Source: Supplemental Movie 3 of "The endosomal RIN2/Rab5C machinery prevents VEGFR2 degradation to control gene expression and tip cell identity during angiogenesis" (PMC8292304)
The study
The authors test what the early endosomal GTPase Rab5C and its activator RIN2 do in VEGF receptor 2 trafficking, signalling and blood vessel sprouting, using human endothelial cells and zebrafish embryos.

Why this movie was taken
It is the control for a companion movie of embryos injected with a rab5c morpholino. A living Tg(fli1a:lifeact-EGFP) zebrafish embryo, injected with control morpholino, is filmed during sprouting of the intersegmental vessels. LifeAct-EGFP labels the actin cytoskeleton in the vasculature, shown here in greyscale (brighter means more signal). Single panel, confocal time-lapse, starting at 28 hours post-fertilization; one image every 6 min for about 1 h (10 frames, printed clock 0 to 54 min). The printed scale bar appears to read 5 µm.

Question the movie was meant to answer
What do the filopodia of sprouting intersegmental vessels look like, and how do they behave over about an hour, in a control embryo?

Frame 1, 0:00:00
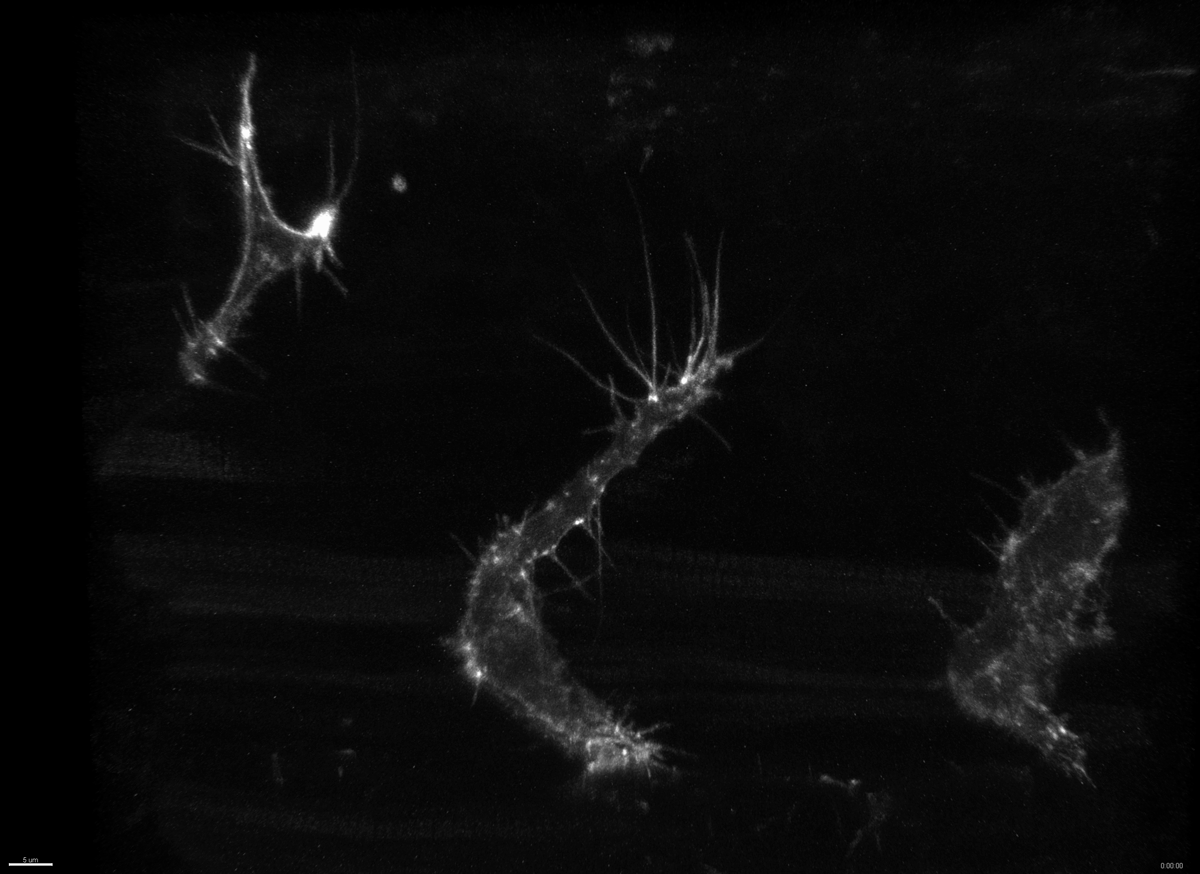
Endothelial cells are building the intersegmental vessels of the zebrafish trunk, which sprout from the dorsal aorta and climb between the somites. In other work, a leading tip cell senses Vegfa through VEGF receptor 2 and extends filopodia, thin bundles of parallel actin filaments, while stalk cells follow behind it. Receptor taken into early endosomes can keep signalling, be recycled or be degraded, so Rab5C could influence how strongly a sprout responds. This control embryo gives the baseline for filopodial number, length and turnover.

At 28 hpf the sprouts are actively exploring. LifeAct shows the central sprout sending a fan of long, fine filopodia from its leading end, probably dorsally, with actin-rich spots at several of their bases. Shorter protrusions line its shaft and its opposite end, so probing is concentrated at the front but not confined to it. The upper-left cell has climbed highest and is forked, with strong actin along its concave edge and a dense accumulation at one arm; its other arm runs to the dorsal limit of the imaged field. It may be a tip cell nearing the dorsal roof, which other control embryos reach at about this age [PMC11841990]. The third segment is broad and lags, with only short protrusions. The segments look isolated and the aorta is not evident, probably because it lies outside the imaged depth; in the companion embryo of this line it is brightly labelled. One frame cannot show which filopodia are growing or retracting.

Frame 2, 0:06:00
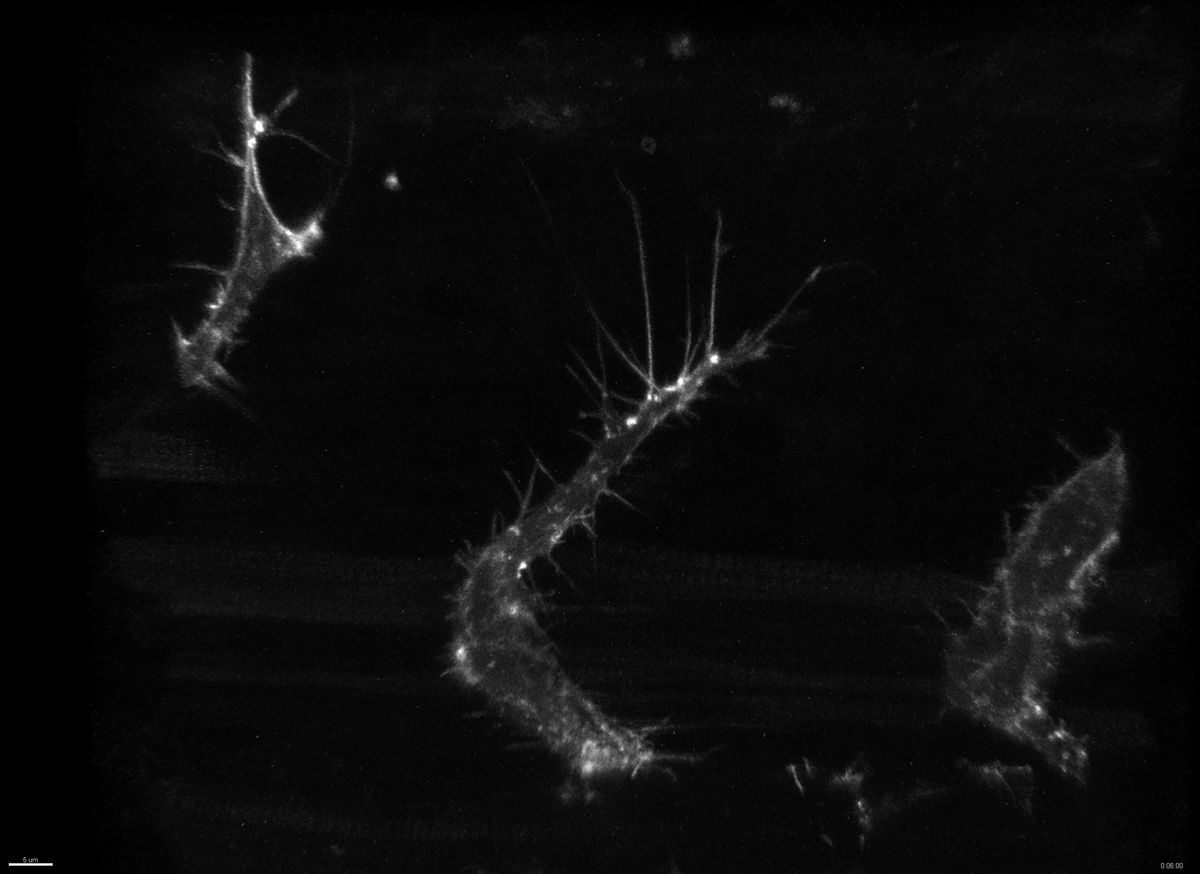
The endothelial cells are rebuilding their filopodia within six minutes, while the sprout bodies behind them barely move. At the central sprout's front, two long filopodia persist on actin-bright bases. Another lengthens markedly toward the upper-left cell, while its neighbour is lost or replaced by shorter ones. The leading end also extends a thicker process with an actin-rich knob and a fine filament beyond it, probably a filopodium being reinforced. If the scale bar is 5 µm, these extensions are roughly 10 to 15 µm, or about 2 µm/min, compatible with actin polymerizing at filopodial tips. Long protrusions along the shaft shorten as new ones appear.

In the upper-left cell, the dense actin accumulation disperses and filopodia beneath it are lost, while the other arm forms new protrusions from a bright node. One reaches toward the opposite arm's long filopodium, though contact cannot be confirmed in projection. Actin is therefore probably being redeployed locally, with probing sites changing faster than the vessel advances.

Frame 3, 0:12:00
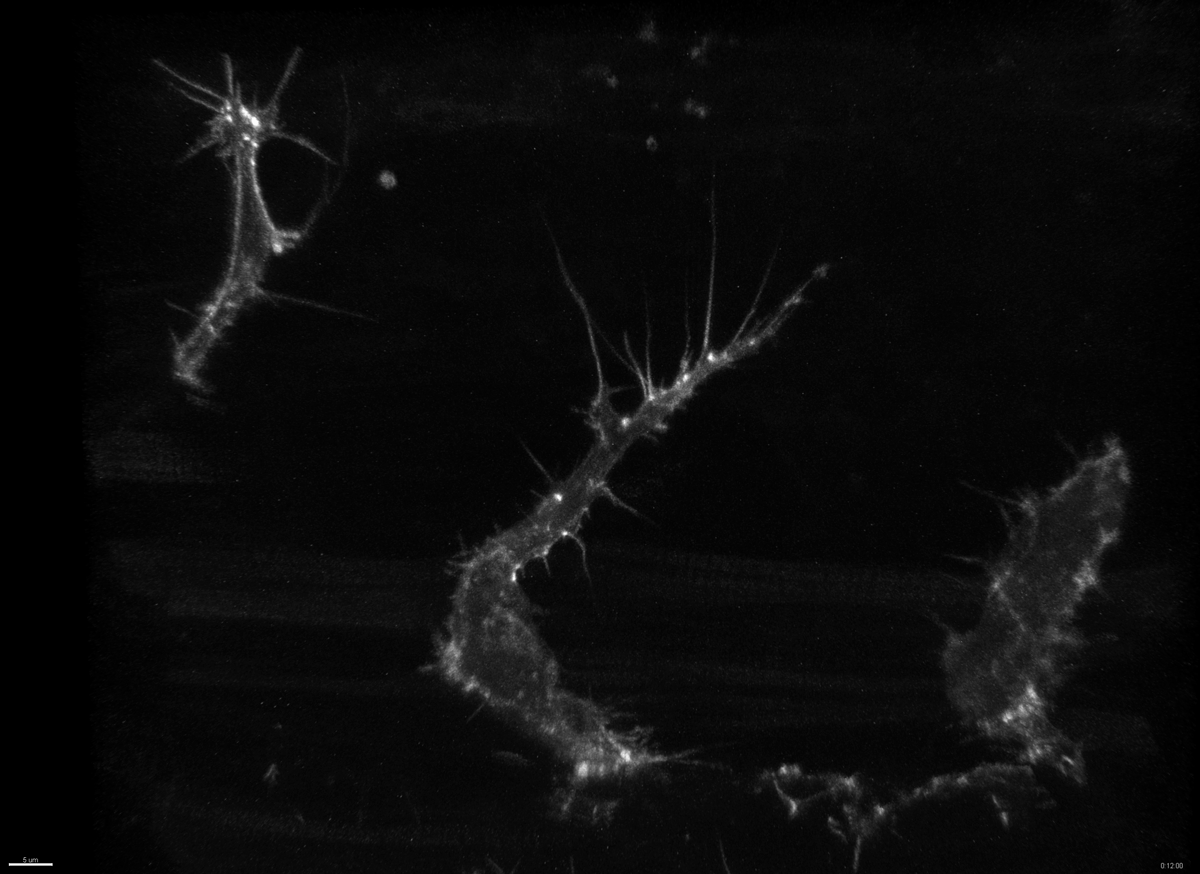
The endothelial cells are now committing to some probes and abandoning others. At the central sprout's front, actin-rich cell body fills in behind the knobbed process seen at 6 min. The knob barely advances, which supports the earlier idea of a reinforced filopodium: cytoplasm and cortical actin are probably advancing along it. One of the two long filopodia persists and lengthens, while the other is lost or cut to a stub. Further back, the shaft broadens into a small protrusion beneath a brighter long filopodium, possibly a competing side branch.

The upper-left cell shifts activity to its upper arm, where the actin node spreads into a hub radiating several filopodia. The other arm shrinks, keeping its fine curved filopodium. A new filopodium of about 12 µm leaves its flank, again roughly 2 µm/min.

Between the sprout bases, scattered actin patches now form a nearly continuous strand, perhaps aortic wall endothelium, though a focal shift could reveal it.

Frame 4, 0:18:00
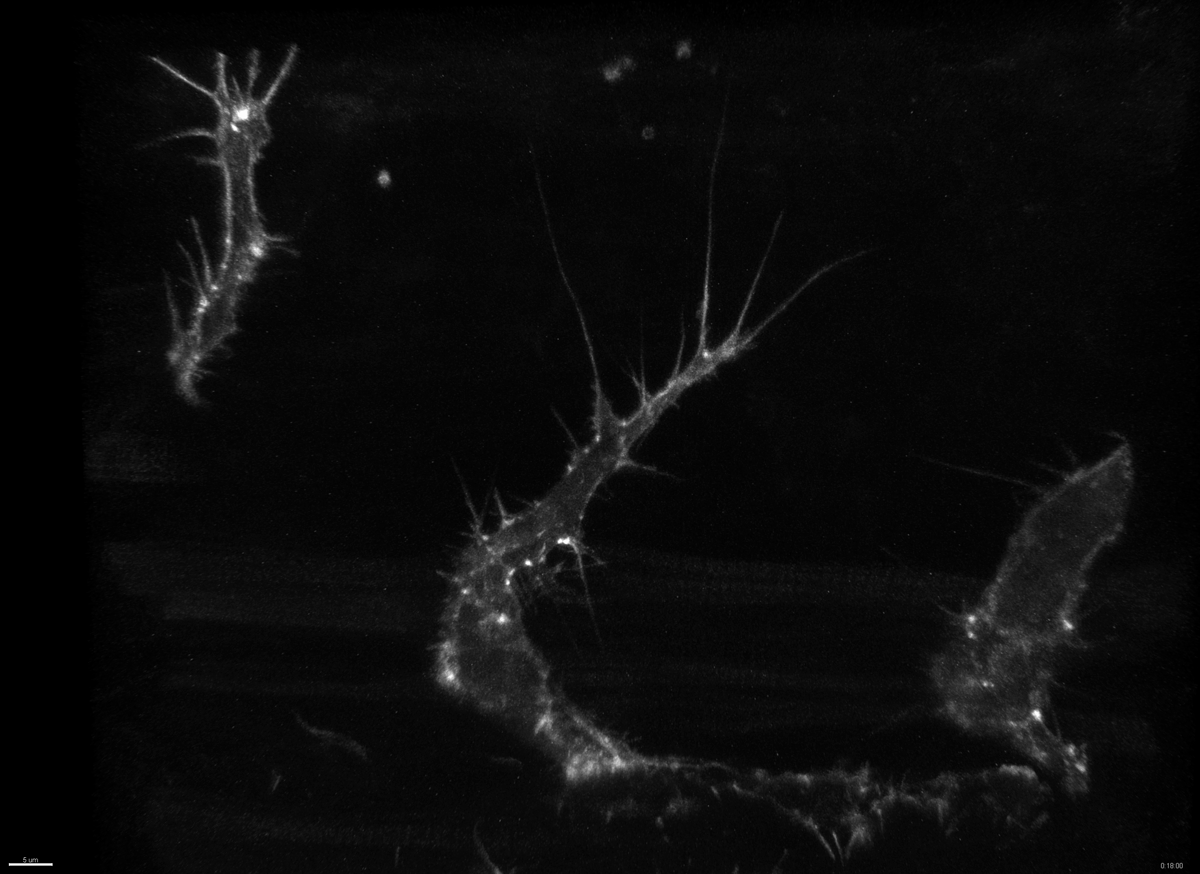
The endothelial cells keep extending some probes while withdrawing others, including one that had looked committed. On the central sprout, the thick process loses its knob and its actin-rich body recedes, leaving a thin filopodium reaching about 5 µm farther. This weakens my earlier view that cell body was advancing stably along it. Two neighbouring filopodia grow about 7 and 10 µm, to roughly 30 µm, again at 1 to 2 µm/min. Such long-lived filopodia probably keep polymerizing at their tips, and one still rises from the small side protrusion.

The upper-left cell loses its curved filopodium, the rest of that arm and the 12 µm flank filopodium, while new ones appear on the opposite flank. Its upper shaft widens and the hub condenses, probably as cytoplasm enters the favoured arm. The third segment also sends a long filopodium toward the central sprout.

The basal strand now nearly links both sprout bases, supporting aortic endothelium, although a focal shift remains possible.

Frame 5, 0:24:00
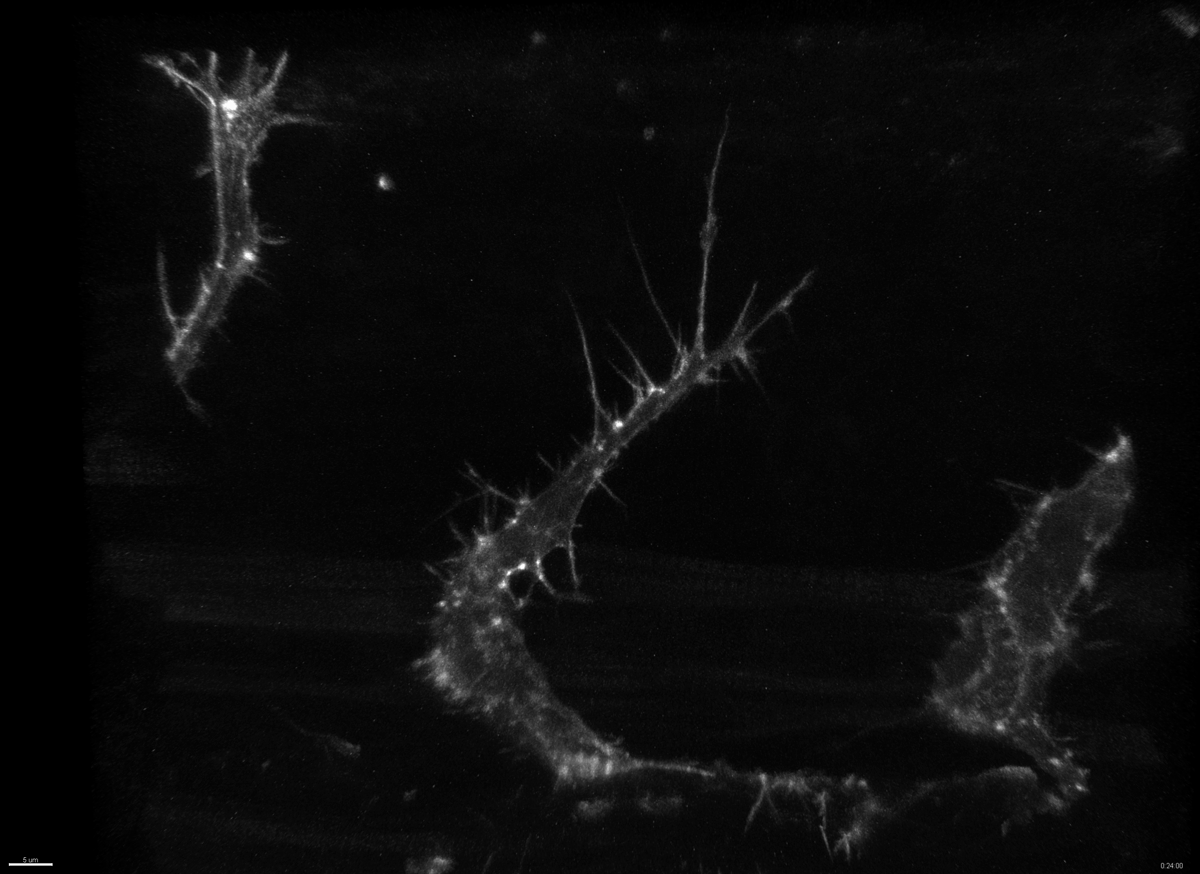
The central sprout now trades long filopodia for more, shorter ones at its front, so even its longest probes are provisional while their summed length hardly changes. One of the two roughly 30 µm filopodia shortens to about 13 µm, over 2.5 µm/min. The side protrusion at its base narrows but keeps that filopodium, beside an actin spot that has stayed in place on the shaft, so it looks more like a lasting probing site than a growing branch. The other stays near full length but gains a bead partway along, perhaps actin or membrane moving within it. The leading filopodium pulls back about 6 µm and thickens, while a new one of about 18 µm rises nearby. Retraction probably reflects rearward actin flow outpacing tip polymerization.

On the concave flank, the actin-rich arches already seen between protrusions sharpen, and one closes into a loop nearly 4 µm wide, possibly tensioned cortex between anchored points.

The upper-left cell keeps favouring its upper arm, which broadens between filopodial bases as most lower flank filopodia disappear. The third segment retracts its long probe, while its tip tapers farther forward and an actin node brightens on its flank. Its internal actin seams sharpen, possibly cell junctions. The basal strand fades in places, so its continuity remains uncertain.

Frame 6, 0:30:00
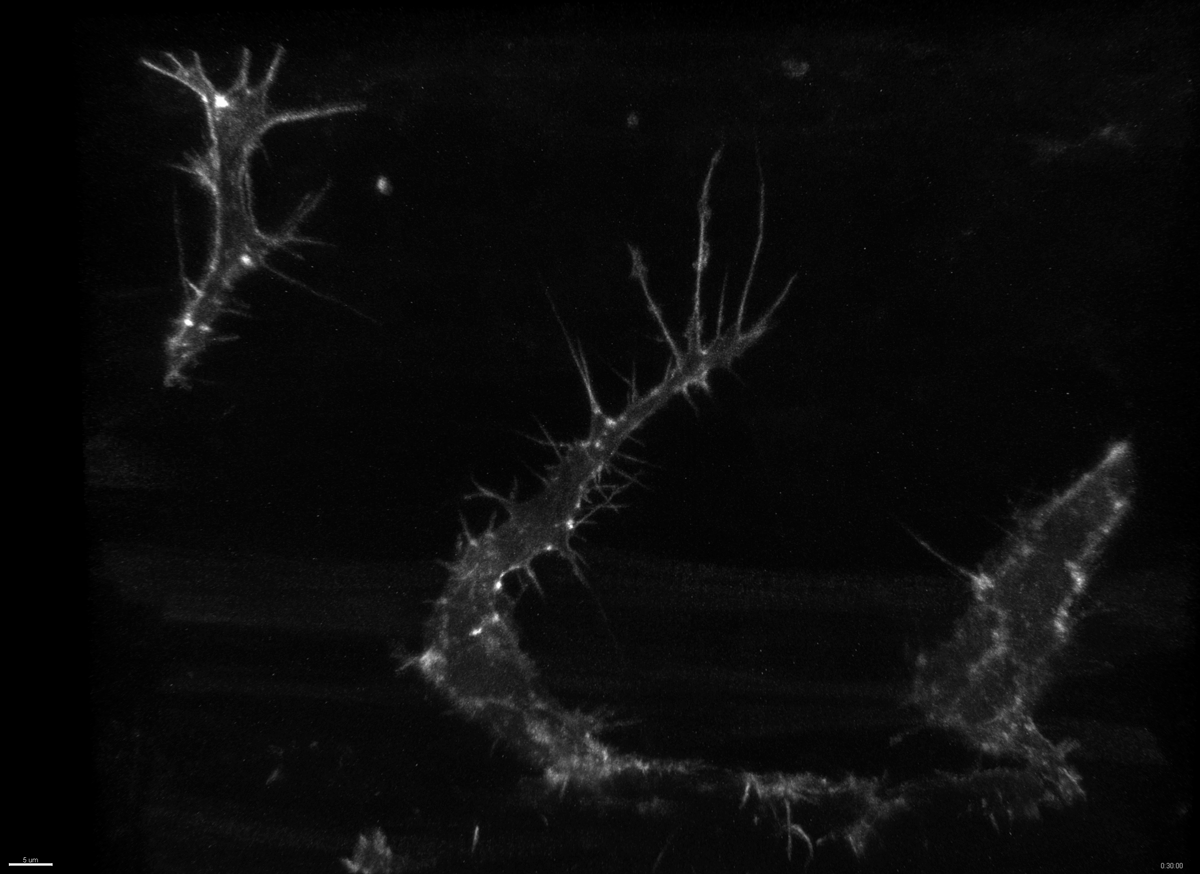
The endothelial cells keep extending new filopodia while older ones shorten, so the summed length at the central sprout's front changes little. There a filopodium rises to about 22 µm beside the leading one. If it grew from the short probe seen there before, it added about 15 µm at 2.5 µm/min, a plausible rate for polymerization at its tip. Two older neighbours each shorten by about 4 to 5 µm. One ends in a swollen tip and the other carries beads, possibly actin or membrane collecting as they retract.

The concave flank bristles with short filopodia on its upper part, the densest shaft probing so far. Lower down, one actin arch persists with a fainter loop beneath it, so that piece of cortex lasts longer than most filopodia.

The upper-left cell opens a new probing site mid-shaft, where it lost its second arm, beside the actin spot that arm left behind; it includes a fine filopodium of about 17 µm. Its upper side filopodium lengthens and thickens over a widened base, probably as cytoplasm enters. The third segment sends a probe of about 11 µm from the flank node that was already bright. The basal strand is nearly continuous again, favouring focal variation over real breaks.

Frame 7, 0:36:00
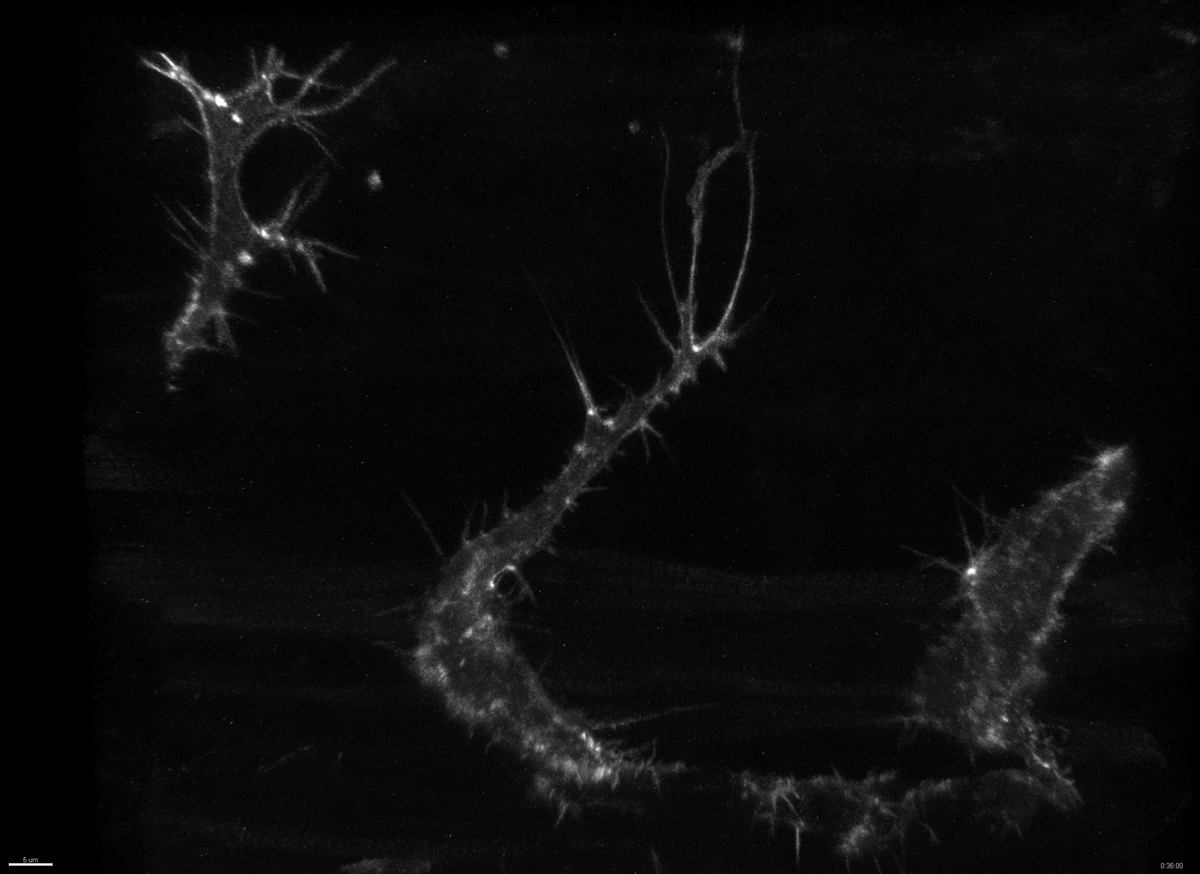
The endothelial cells turn over most of their probes again while reinforcing a few. At the central sprout's front, two long filopodia bow together and appear to meet, closing a loop from which a finer filament runs about 10 µm farther, to the dorsal limit of the imaged field. The longest reach is now at least 33 µm. They may be adhering or merely crossing in projection. The beaded one thickens toward its end instead of shortening, so my retraction reading of its beads looks wrong; actin or membrane is probably gathering distally. The leading process shrinks to a short probe, so the cell's favoured direction has shifted.

Most filopodia on the concave flank are lost, but the small loop seen there since 24 min tightens into a bright actin ring about 3 µm wide, perhaps a curled filopodium or a membrane loop.

In the upper-left cell, the thick side filopodium becomes a broad, branched fan, so the top of the cell now spreads about 27 µm to both sides in a T. This probably prepares it to join neighbours in the dorsal longitudinal vessel. The mid-shaft site thickens into an actin-studded branch with several filopodia, although its 17 µm probe is gone. The third segment replaces its single probe with several from the same bright node.

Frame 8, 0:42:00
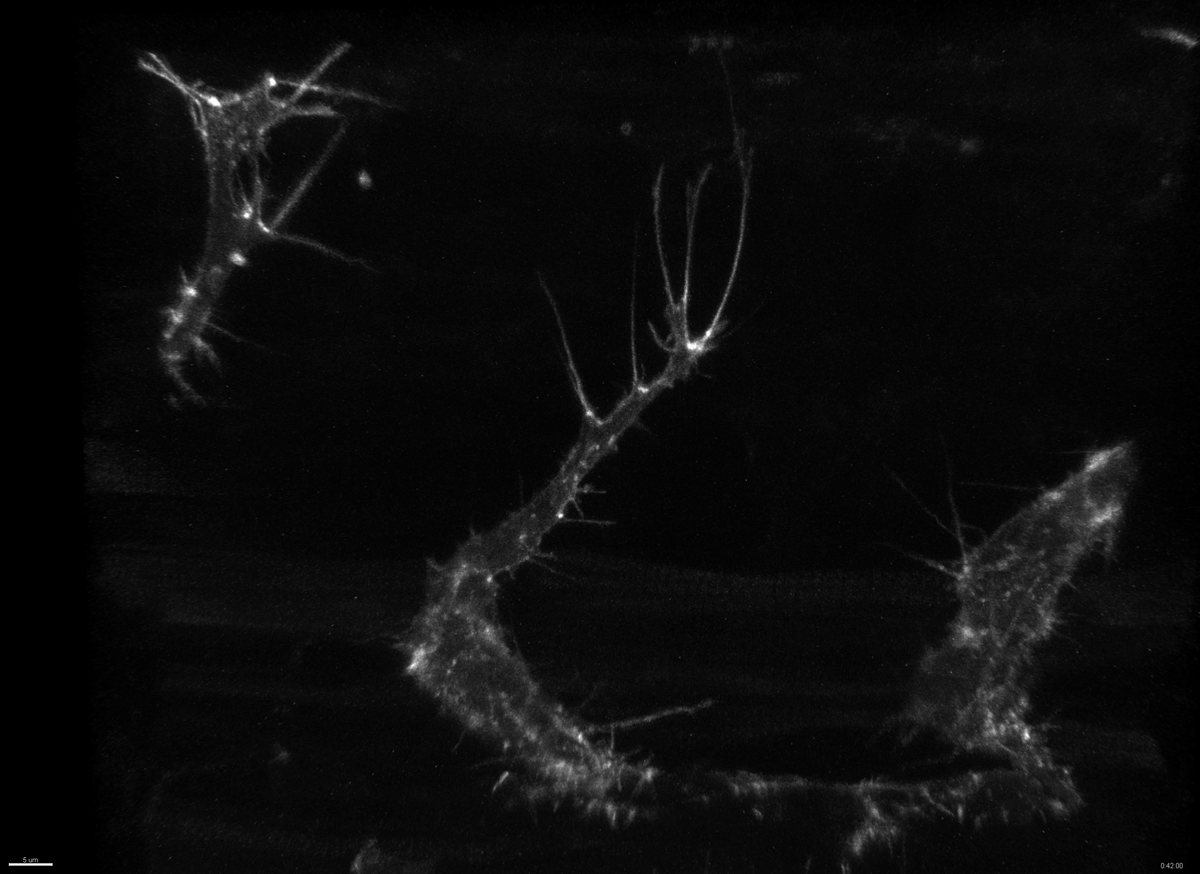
The endothelial cells concentrate probing into a few long filopodia. At the central sprout's front, the loop opens: its beaded arm loses the distal thickening and ends freely, while the other arm keeps its long, fine extension, still reaching the edge of the imaged field. Any contact between them was therefore brief, or they only crossed in projection. A shorter neighbour curls into a hook, probably buckling as it retracts.

Behind the front, a new filopodium of about 18 µm rises from a bright actin spot on the shaft, roughly 2.5 to 3 µm/min, like the burst at 30 min. At the sprout's aortic end, a straight probe lengthens to about 16 µm, so the base explores too. The actin ring on the concave flank has gone after lasting at least 12 min as a loop, though a bright spot still marks its place.

The upper-left cell prunes its mid-shaft branch to two filopodia of about 12 to 15 µm, so that branch was not stable, while its spread top holds its width. The third segment's node persists and its probes lengthen to about 13 µm. The basal strand is no more complete than at 18 min, but is still probably the aortic roof.

